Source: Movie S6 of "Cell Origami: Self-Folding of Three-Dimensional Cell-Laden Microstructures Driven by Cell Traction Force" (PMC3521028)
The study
The authors culture adherent cells on micro-patterned plates of parylene (a transparent polymer) coated with fibronectin, and study how the traction force of the cells acts on the plates. The glass around the plates carries MPC polymer, which inhibits cell adhesion.

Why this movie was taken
It follows many identical plate patterns in parallel. Each is a cross-shaped group of six square plates. In this design thin flexible joints link the plates, over a sacrificial layer of 3–5% gelatin, which can dissolve at the 37°C culture temperature; no glass tip is used to push the plates. The cells are NIH/3T3 mouse fibroblasts, according to the matching figure. Time-lapse phase contrast, grey scale, no fluorescent marker, one field. The printed clock, read as h:min:s, runs from 00:00:00 to 70:04:47, about 15 min per frame if evenly spaced. Its zero relative to cell seeding is not stated. No scale bar is visible in the two frames checked.

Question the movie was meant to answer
What happens to the plates and the cells on them over about three days, and how similar is it across the array?

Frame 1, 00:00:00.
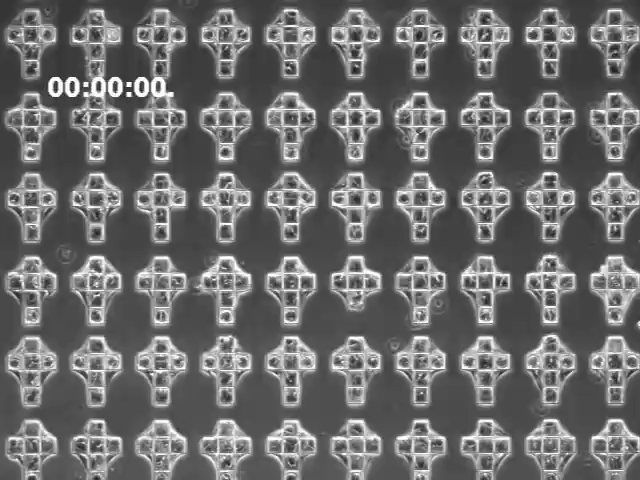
NIH/3T3 fibroblasts grip the fibronectin on these plates through integrin adhesions, and their actin–myosin bundles pull inward on those anchors. On a rigid dish the substrate resists this pull. Here a cell that spans two plates loads a flexible joint, and because it sits on the upper face, its tension acts above the hinge and should tend to swing the plates up. The six squares form the flat net of a cube, so the experiment asks whether cell traction alone can fold it once the gelatin beneath lets go, and how uniformly that happens across dozens of copies.

The fibroblasts have already attached and spread, so seeding came earlier. Textured cell material occupies most plates, and cells or sheets bridge many inner corners of the crosses with taut, inward-curved free edges, the shape expected of contractile tissue held at its ends. The MPC-coated glass is nearly bare apart from a few rounded cells, so adhesion is largely confined to the plates. Nearly every net still lies flat: either gelatin or residual attachment still holds the plates, or the pull is not yet sufficient. One cross lacks its full lower arm; whether that plate folded early or was lost cannot be told here.

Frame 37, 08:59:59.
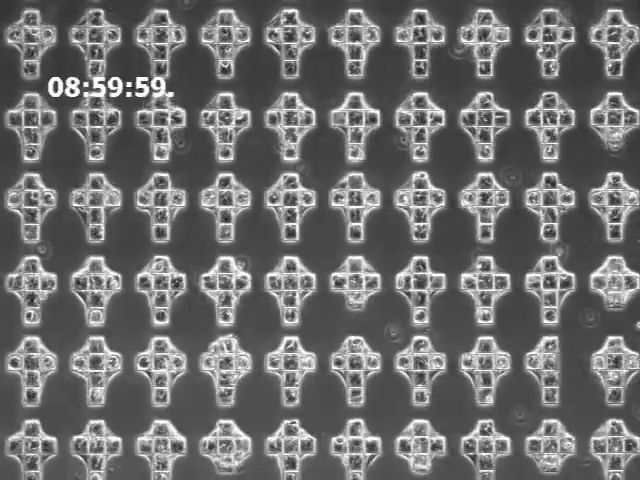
Single plates have begun to give way to the fibroblasts' pull, one net at a time. Five more crosses have lost about one plate's length from the long arm, the first by 1 h, others between about 2 and 4.5 h, and one by 08:30, each within half an hour or less. Another loses one side arm, still whole at 06:15, narrowed at 06:30 and gone by 06:45. The shortened arms end in a thick, bright edge and stay short, as expected if the outer plate has tipped up or over and the cells hold it there. The narrowed side arm and the unchanged arm that was short at the start favour folding over loss, though a detached plate is not excluded.

Most nets are still flat, although their cells keep rearranging and still span the inner corners. The staggered onset suggests a local threshold: a plate probably moves only once its gelatin releases and enough cells pull across its joint. An outer plate, hinged on one side, should yield most easily. No net has closed into a cube.

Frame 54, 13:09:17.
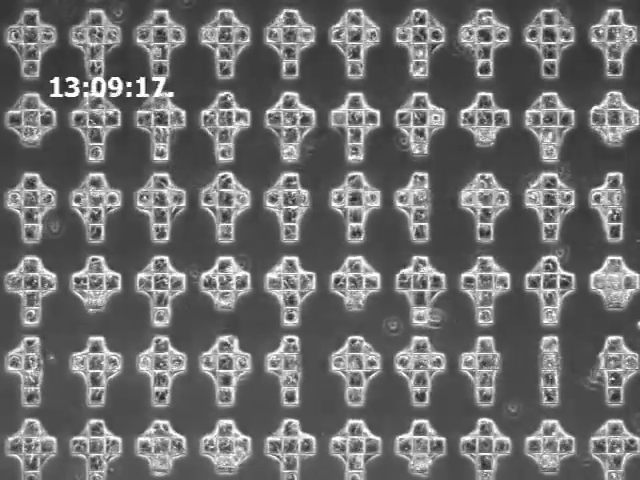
The fibroblasts' pull is now lifting side plates as well as long-arm tips, each joint still yielding largely on its own. About five more long arms shorten by roughly a plate, the first by 09:45, and at least four more nets lose a side arm, with three of these clearly changed by 10:30. One net that had already lost a side arm loses the opposite one by 11:45, leaving a strip one plate wide. Its central region turns brighter and more granular, as expected if cell-covered plates now stand over or lie on it, which supports folding over loss.

Individual arms change within roughly 45 minutes or less, after hours of lying flat, and I see no clear reopening. This fits a plate held until its gelatin or residual adhesion releases, then swung up quickly by tension the cells had already built, and kept there by sustained contraction. Release itself is inferred. Most nets remain flat and none is clearly a closed cube, so timing varies widely across identical copies.

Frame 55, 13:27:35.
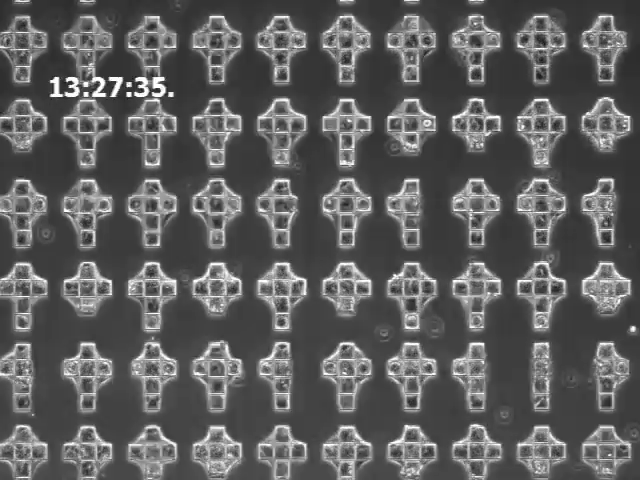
The fibroblasts on one net now bend a long arm in steps slow enough to follow, the clearest evidence so far that these arms fold rather than break off. In the second row, this net's outer plate was already foreshortened at 13:09, and 18 minutes later the arm is shorter still, ending between its flat length and that of the fully shortened arms. The end remains bright and still connected to the net. A detached plate would not shrink by degrees, so it is probably rotating about its hinge while actin–myosin tension across the joint keeps pulling. Tilting lets contractile cells shorten, and viscous gelatin residue or joint stiffness may set the pace.

A side plate in the third row also looks narrower, less certainly. Elsewhere, folded arms stay folded and most nets remain flat, so neighbouring nets are still not synchronised. The whole array moved together because the view was displaced, not by traction; the bottom row's arm ends can no longer be judged.

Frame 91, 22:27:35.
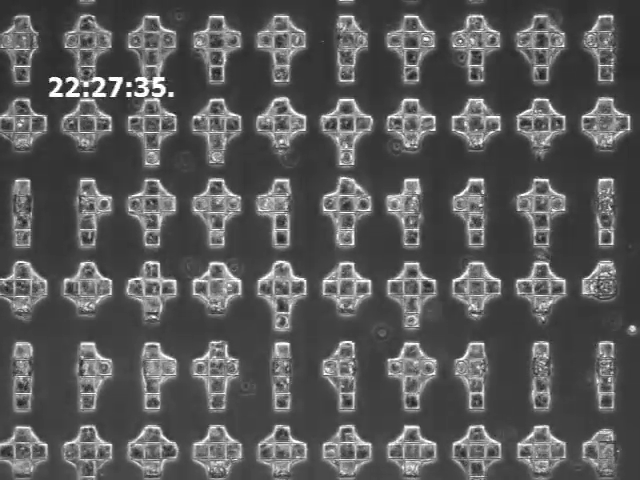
Fibroblast traction keeps folding plates, and on one net the folding has now spread from plate to plate. In the fourth row, the net farthest right had already lost its long-arm tip. By about 17:30 it has lost one side plate, and between 18:28 and 18:58 the next long-arm plate, leaving a compact, granular cluster with one side arm still out. As plates swing inward, the cells on them probably come close enough to pull across neighbouring faces, though it is not yet a clear cube.

Elsewhere, full-length long arms in rows two and four drop from about twelve to five, some through foreshortened intermediates over 1.5–3 h. Strips missing both side arms rise from one to six, all in rows three and five. I would correct my earlier view that an outer plate yields most easily. Tips in rows three and five stay flat, and the plates yielding first are mostly those bearing a ring. That points to a built-in difference, possibly in release or anchorage, setting where cells succeed, while timing still varies.

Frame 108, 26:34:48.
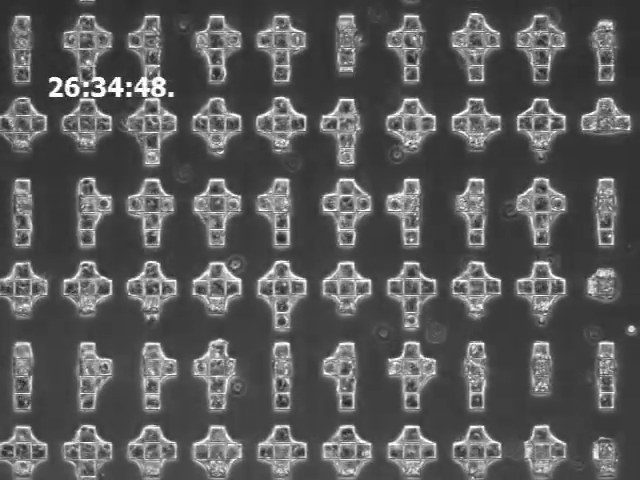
Fibroblast traction is now spreading through nets that had already begun to fold. In the fourth row, the compact cluster at the far right tips up its top plate by about 26:00 and its remaining side arm narrows. The bottom row's last net goes as far, tipping its top by 23:13 and its last side arm by 25:58. These are the nearest things yet to closed boxes, though a top view cannot confirm closure. Higher in that column, the second row's net loses its second long-arm plate by about 24:00.

The first row changes too: its first, sixth and tenth nets become strips between about 24 and 26:30, and the sixth then tips its long-arm end. In the fifth row, the eighth net's side arm narrows over roughly 2–3 h, while its neighbour, already a strip, folds its tip within 15 minutes. Ring plates still mostly yield first, but ringless plates can follow, and the second row's sixth net loses a side arm before its ringed tip. Raised plates probably bring cells on adjoining faces together, giving their actomyosin new spans, though continued gelatin release could also explain it.

The most advanced clusters are in the rightmost column, hinting at locally earlier release or denser cells.

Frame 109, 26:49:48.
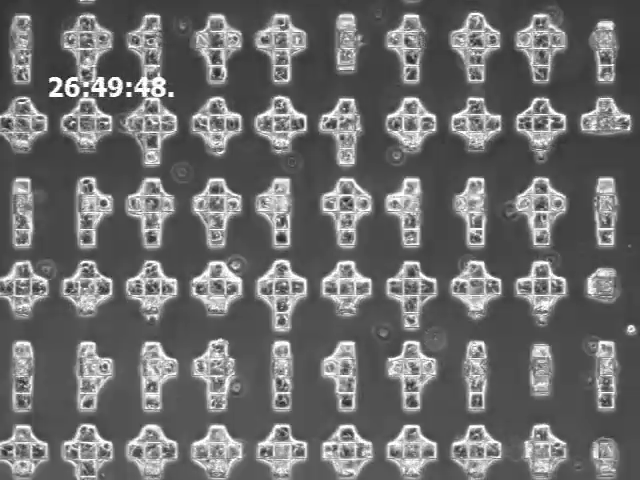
The fibroblasts hold the nets in their existing shapes over these 15 minutes, and I see no plate clearly fold or reopen. The compact cluster at the far right of the fourth row stays closed up, the shortened arms and strips keep their outlines, and cell sheets still span the inner corners of the flat crosses with taut, curved edges. The cells therefore probably keep up steady actomyosin tension between folding steps, although stuck or deformed joints could also keep a folded plate in place.

Plates that are still flat presumably await gelatin release or stronger pull across their joints; this short interval cannot separate the two. Cell texture looks crisper on every net while the bare glass also brightens, which points to a focus or illumination change rather than a shared cell response.

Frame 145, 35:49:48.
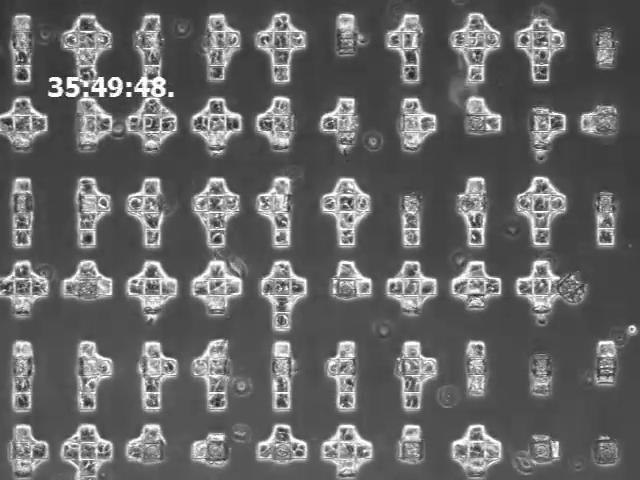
The fibroblasts have pulled one net compact enough for it to behave as a single free body. The cluster at the far right of the fourth row tilts and shifts by about half a plate between 31:35 and 31:50, keeps turning, then travels nearly two plate lengths from about 34:20 and by 35:05 lies against its neighbour, still in one piece. Its last hold on the glass has evidently failed, while cell–cell contacts and actomyosin tension probably keep its faces together. This strengthens the case for a box, though complete closure remains unproven.

Folding also spreads faster through partly folded nets. In the second row, the third net from the right loses its second long-arm plate by 28:19 and a side arm by 31:19; its right-hand neighbour tips its top plate, then a side arm. The bottom row now has several square, compact nets. Most are toward the right, consistent with earlier release or denser cells there, while many nets in the first and third rows keep arms flat. Several ring-bearing plates also remain flat, so a ring alone does not ensure early folding.

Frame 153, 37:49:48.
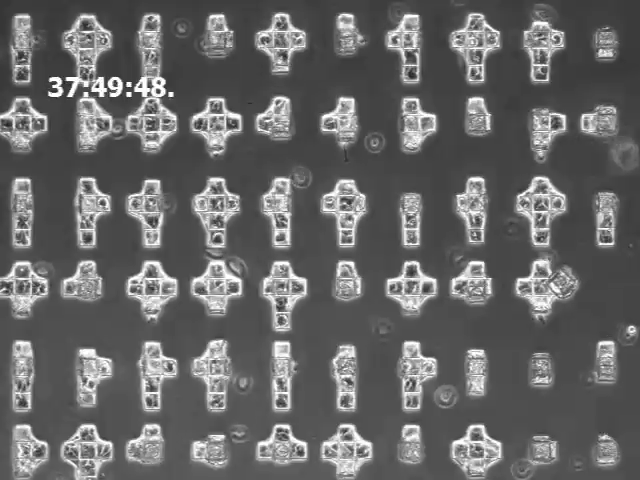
The fibroblasts now collapse most of one net in about two hours, showing that folding can run quickly from plate to plate once it starts. In the first row, the fourth net's long arm is already shorter by 36:04 and retreats further; by 37:49 only its top plate and a narrowed side arm still extend from a compact, granular block. The outer plate probably brings its cells over the next joint, adding tension there, though the gelatin could also be releasing plate by plate. Its right-hand neighbour, the fifth, starts its own fold: the long-arm tip foreshortens steadily from 37:19 and by 37:49 has lost over half its length.

In the second row, the third net from the right swings up its last side arm, seen edge-on as a narrow strip at 37:04, a rotation expected of a hinged plate. Several fourth-row side arms narrow too.

The freed fourth-row cluster turns and comes to overlap its neighbour, now showing a square outline, which strengthens the box reading. Neighbouring cells could be pulling it in, but drift would do the same. Many crosses remain open, so timing is still far from uniform.

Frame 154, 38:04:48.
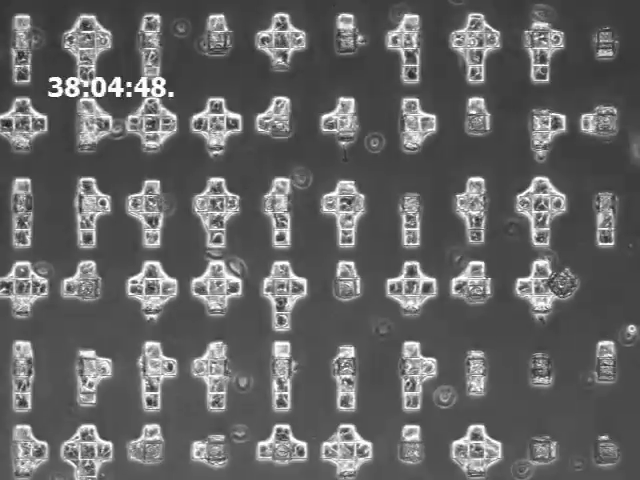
The fibroblasts mostly hold their folds over these 15 minutes, and no closed net clearly reopens. Compact blocks and many shortened arm ends darken together across the array while open, flat plates look almost the same. So many nets changing at once points to a focus shift, not a shared cell response, but the selectivity is useful: folded parts probably stand at a different height from the flat plates. This supports plates being raised into three dimensions rather than lost, though it does not prove that any box is fully closed.

The freed fourth-row cluster stays compact against its neighbour, its square outline now rounder and more ragged. It may have turned or tilted, with actomyosin tension and cell–cell contacts still probably holding it together. In the first row, the fifth net's long-arm tip continues the fold begun at 37:19 and now shows only as a short bright end. About 45 minutes of steady foreshortening is what a plate rotating about its joint under sustained pull would show. Open crosses keep their taut cell sheets, so tension alone does not guarantee immediate folding.

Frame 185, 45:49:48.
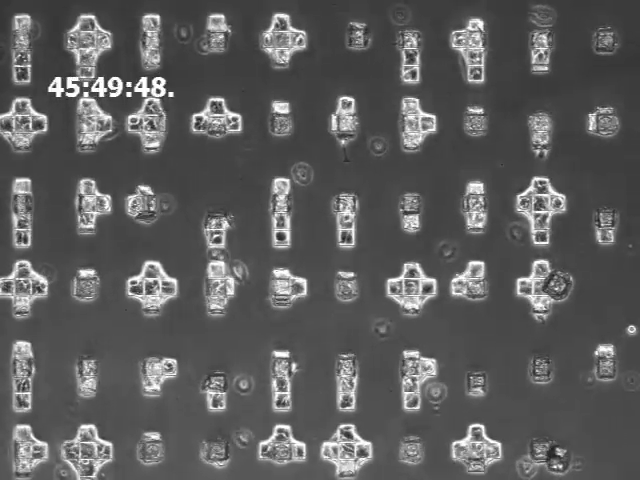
The fibroblasts are now folding nets from the head end as well as from the tips, so the central plate need not be the base. In the fourth net of the third row, the top and both side arms still lie flat at 42:19; by 42:50 this head has tipped up as a unit, and by 45:49 it is a dark, granular block over the first long-arm plate, with only the last square flat. The fifth row's fourth net does the same from 38:49, its eighth by 41:49, and the third row's tenth by 42:34. Probably the gelatin releases the centre first, and the cells swing the freed part over whichever plates remain held.

In the fourth row, the fifth net folds its left arm by 41:49, then its long arm between 44:49 and 45:34, again a long wait followed by rapid collapse.

Two more bodies come free. The first row's sixth turns at 41:49 with its top plate still out, draws that plate in by about 43:34 and shifts less than a plate to the right, so cells seem able to finish closing after release. The bottom row's last turns, then comes to lie against its left neighbour by 44:19. Several crosses stay open.

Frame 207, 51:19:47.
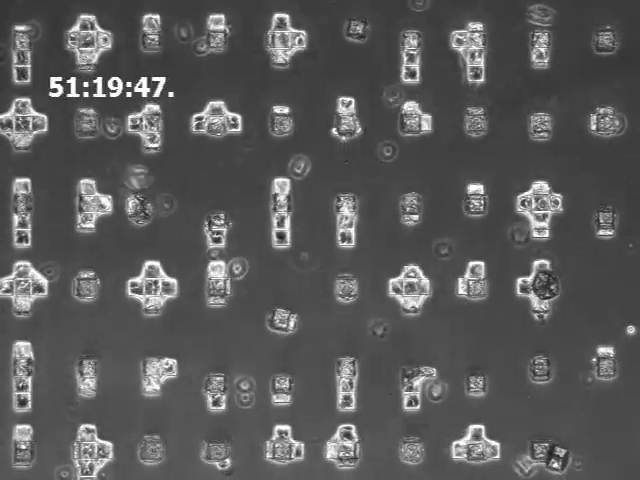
The fibroblasts keep closing nets along different routes, and one net shows that folding and release are separate steps. In the fourth row, the fifth net draws in its last side arm by 46:49, is compact by 47:34, and by 48:34 has turned and come free. It then drifts toward the fifth row with one end plate apparently still ajar. Anchorage to the glass can therefore fail before the box shuts, while cells and joints hold the faces together.

The fifth row's fifth net swings its head onto the long arm between 47:34 and 48:34. Its seventh net does so around 50:19, and its remaining side arm then narrows toward edge-on. Elsewhere the second row's second net collapses within its last hour, after hours with an arm still out.

The cluster freed earlier in the fourth row now shows a roughly hexagonal outline with internal spokes, as a cube tipped onto a corner would. That is the best evidence yet for a real box. Several crosses stay open, so timing remains uneven.

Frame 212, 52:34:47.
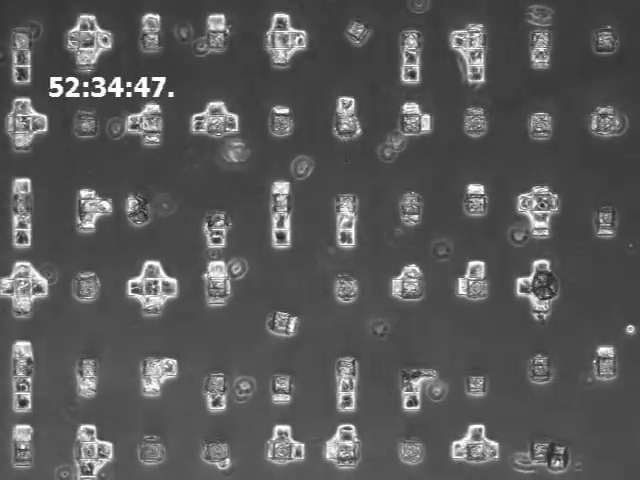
Fibroblast traction completes several folds this hour, at clearly different speeds. In the fourth row, the seventh net's right arm has been narrowing slowly since about 50:05, while its left and long arms hold. At 51:34 the long arm starts inward, by 51:49 it and both side arms draw in together, and by 52:34 only a narrow left strip and the top project from the block. Near-simultaneous yielding of separate joints suggests that the gelatin beneath the centre let go, freeing tension already stored in the cells, though release itself is not visible; the earlier slow tilt of one arm shows that not all joints waited for it. The second net of the third row tips its head just as abruptly, between 52:19 and 52:34.

Other plates move by degrees: the second row's third net shortens its long arm over about an hour, and the third row's ninth foreshortens its head and slightly its side arms. Joint stiffness or lingering adhesion probably slows these.

The first row's sixth body turns to a diamond without opening, so cell tension and contacts probably hold it shut. The spoked hexagon in the fourth row also persists, supporting the box reading. Several crosses remain open.

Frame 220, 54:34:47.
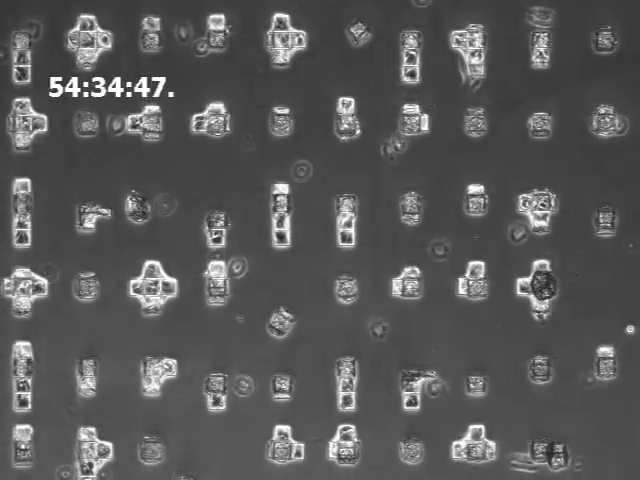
Fibroblast tension now swings a whole section of one net as a unit. In the third row, the second net's head sinks toward the long arm over about two hours, and the attached side arm thins to a strip with it while keeping its length. A side plate folding on its own joint would shorten instead, so the centre is probably turning about the long-arm joint and carrying that arm along, as the fifth row's seventh net apparently did. In the second row, the fourth net's right arm does shorten, through a narrow intermediate by 53:34, so this joint yields on its own.

The bottom row's fourth body turns by 53:19, is off its site by 53:49 and reaches the field edge still compact. Its last anchorage has failed, and flow probably carries it off. The freed fifth body of the fourth row turns to a diamond and its ajar plate no longer projects, so it has either closed or rotated out of view. Many crosses barely change, so release and pull remain locally timed.

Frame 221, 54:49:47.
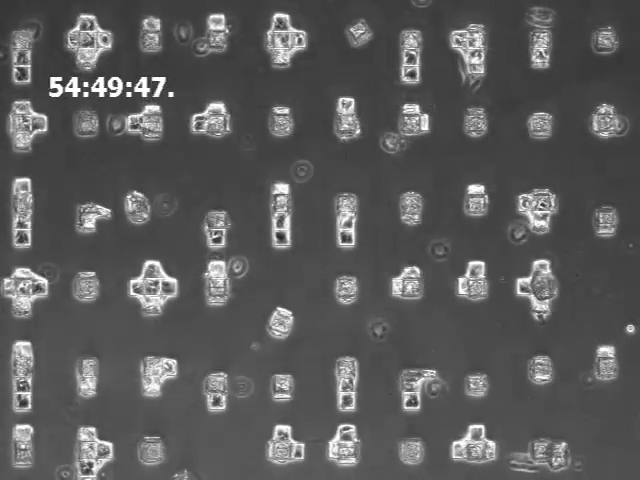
The fibroblasts mostly hold their folds over these 15 minutes; I see no joint clearly yield or reopen. Compact blocks turn brighter and crisper together across the array while flat crosses barely change, the reverse of the darkening at 38:04. This again points to a focus shift rather than a shared cell response, and fits folded nets standing above the flat plates. The freed cluster overlapping the fourth row's ninth net is among those that lighten most, as expected if it rests on top of that net, but the fifth row's ninth block, still on its own site, lightens as much, so brightness alone does not fix height.

The fourth row's freed fifth body does turn: its diamond becomes an upright block with a band at its upper end, probably the ajar plate coming back into view. That favours the plate having rotated out of sight earlier over having closed, though a side face of a closed box could look similar. The body stays in one piece, so cell contacts, contraction and the joints probably keep it together without anchorage, while gentle flow may turn it.

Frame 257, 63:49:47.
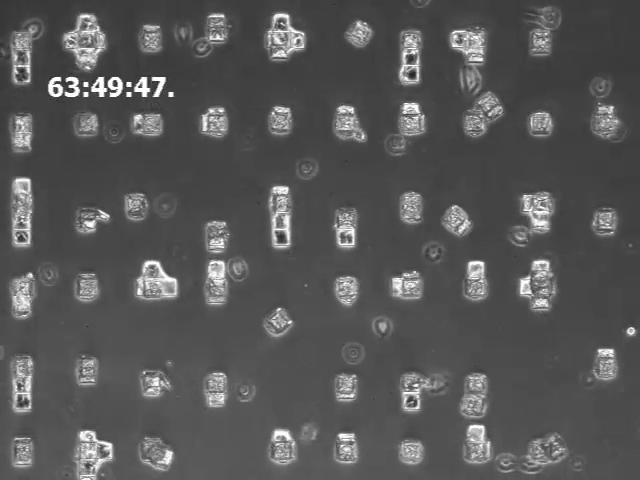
Fibroblast contraction keeps closing nets, and four more compact bodies lose their last anchorage: the first row's tenth, the fifth row's fifth and ninth, and the third row's eighth. The last draws its head plate in gradually, then turns by 62:19 and moves off. All four travel down and left, so shared flow or drift seems likelier than neighbouring cells reeling them in. Three end up against or overlapping other nets, where cells may make new contacts that keep them there, though simple obstruction would also do.

The sixth nets of rows three and five swing their heads onto the long arm by 57:49. The fifth row's then tips its last plate more slowly, foreshortened by 60:49 and drawn in by 63:49, probably because residual adhesion or joint stiffness resists steady actomyosin pull. In the fourth row, the third net loses its long arm by 59:19, and the first loses its side arms one after the other. The first row's second net still keeps its top and left arm out, but its right arm has narrowed slowly since about 61:49, so release or tension still differs even between joints of one net.

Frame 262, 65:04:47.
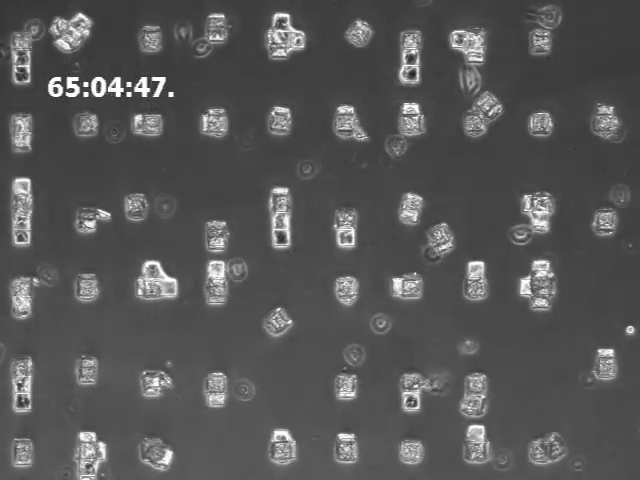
Fibroblast tension folds much of the first row's second net just before it loses its anchorage. With its right arm already narrowed, this late holdout swings in its remaining long arm between 64:19 and 64:49, while its top and left arm stay out. By 65:04 it is a tilted, lobed cluster shifted off its site, not a square block. The gelatin or residual adhesion under it probably failed in steps, letting the cells bend the freed joints first and then leaving the whole net loose. Like the fourth row's fifth net, it shows that release can precede closure. The first row's sixth drew in its last plate after turning loose, so the cells may yet finish this box too.

In the bottom row, the second net draws its right arm in to a narrower strip by 64:04 and then holds it there. The third row's seventh body tilts at the end, so its hold may be weakening.

The freed eighth body of that row keeps turning and creeping down and left onto a rounded cell. Meanwhile an out-of-focus particle, probably a floating cell, travels up and right. Opposite flow at different heights, as in convection, could explain both, so the earlier shared drift need not extend through the medium's depth.

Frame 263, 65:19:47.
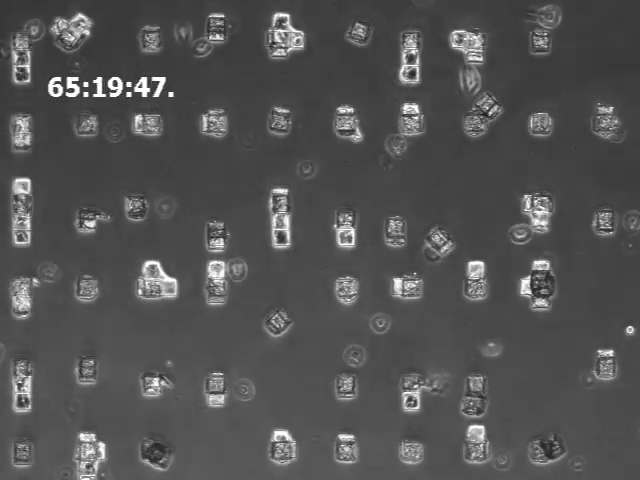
The third row's seventh body loses its last anchorage, completing the weakening suggested by its tilt at 65:04. Within 15 minutes it leaves its site and moves nearly two plate lengths down and left, yet stays a compact block, so the fibroblasts' contacts and actomyosin tension, with the joints, probably hold its faces together. Its freed neighbour, the eighth, turns into a diamond with distinct faces, supporting a box-like shape.

The first row's second net stays a tilted, lobed cluster with plates still projecting, so release has not led to immediate closure.

Many folded blocks darken together while flat plates stay bright, again a focus shift. The fourth row's ninth site and the bottom row's third, where freed clusters lie on the nets, darken most strongly, fitting greater height there.

The floating particle now moves mainly right, while a rounded cell beyond the third row's end moves down and right. Flow therefore seems locally variable, and my simple convection picture is less secure.

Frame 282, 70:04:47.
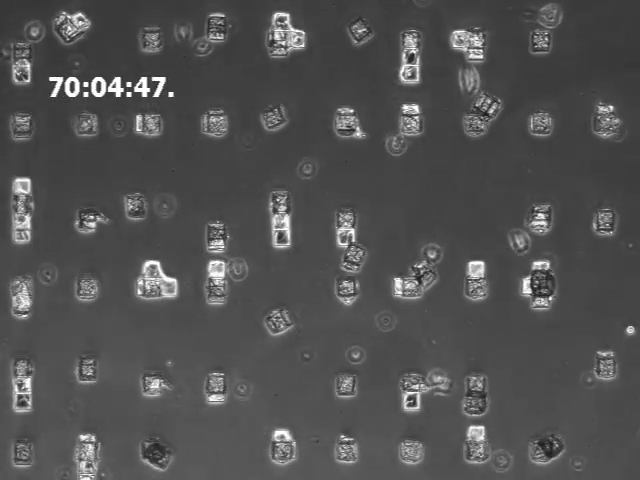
Fibroblast traction is still folding nets almost three days in, including late ones at the array's left edge. The second row's first net draws its long strip into a compact block by 66:04. The first row's first starts to sink its granular head onto the long arm at about 66:34 and keeps lowering it to the end. The bottom row's second still shows its right arm as a narrow strip at 66:04; it thins to little more than an edge by 70:04. In the third row, the ninth loses its left arm by 67:49, then its remaining part shortens more slowly, probably against joint stiffness or residual adhesion.

The second row's fifth body turns by 68:34, so its anchorage is failing. The third row's freed seventh and eighth bodies come to rest against the sixth net and a fourth-row net; new cell contacts may hold them there. The first row's second net tightens somewhat but keeps projecting plates, so release has not ensured closure.

Most nets end compact or nearly so, yet about a third keep at least one plate out, one still with a taut cell sheet across its corner. The folding route is shared, but timing and completion are not; uneven gelatin release and differing cell pull remain the likely causes.

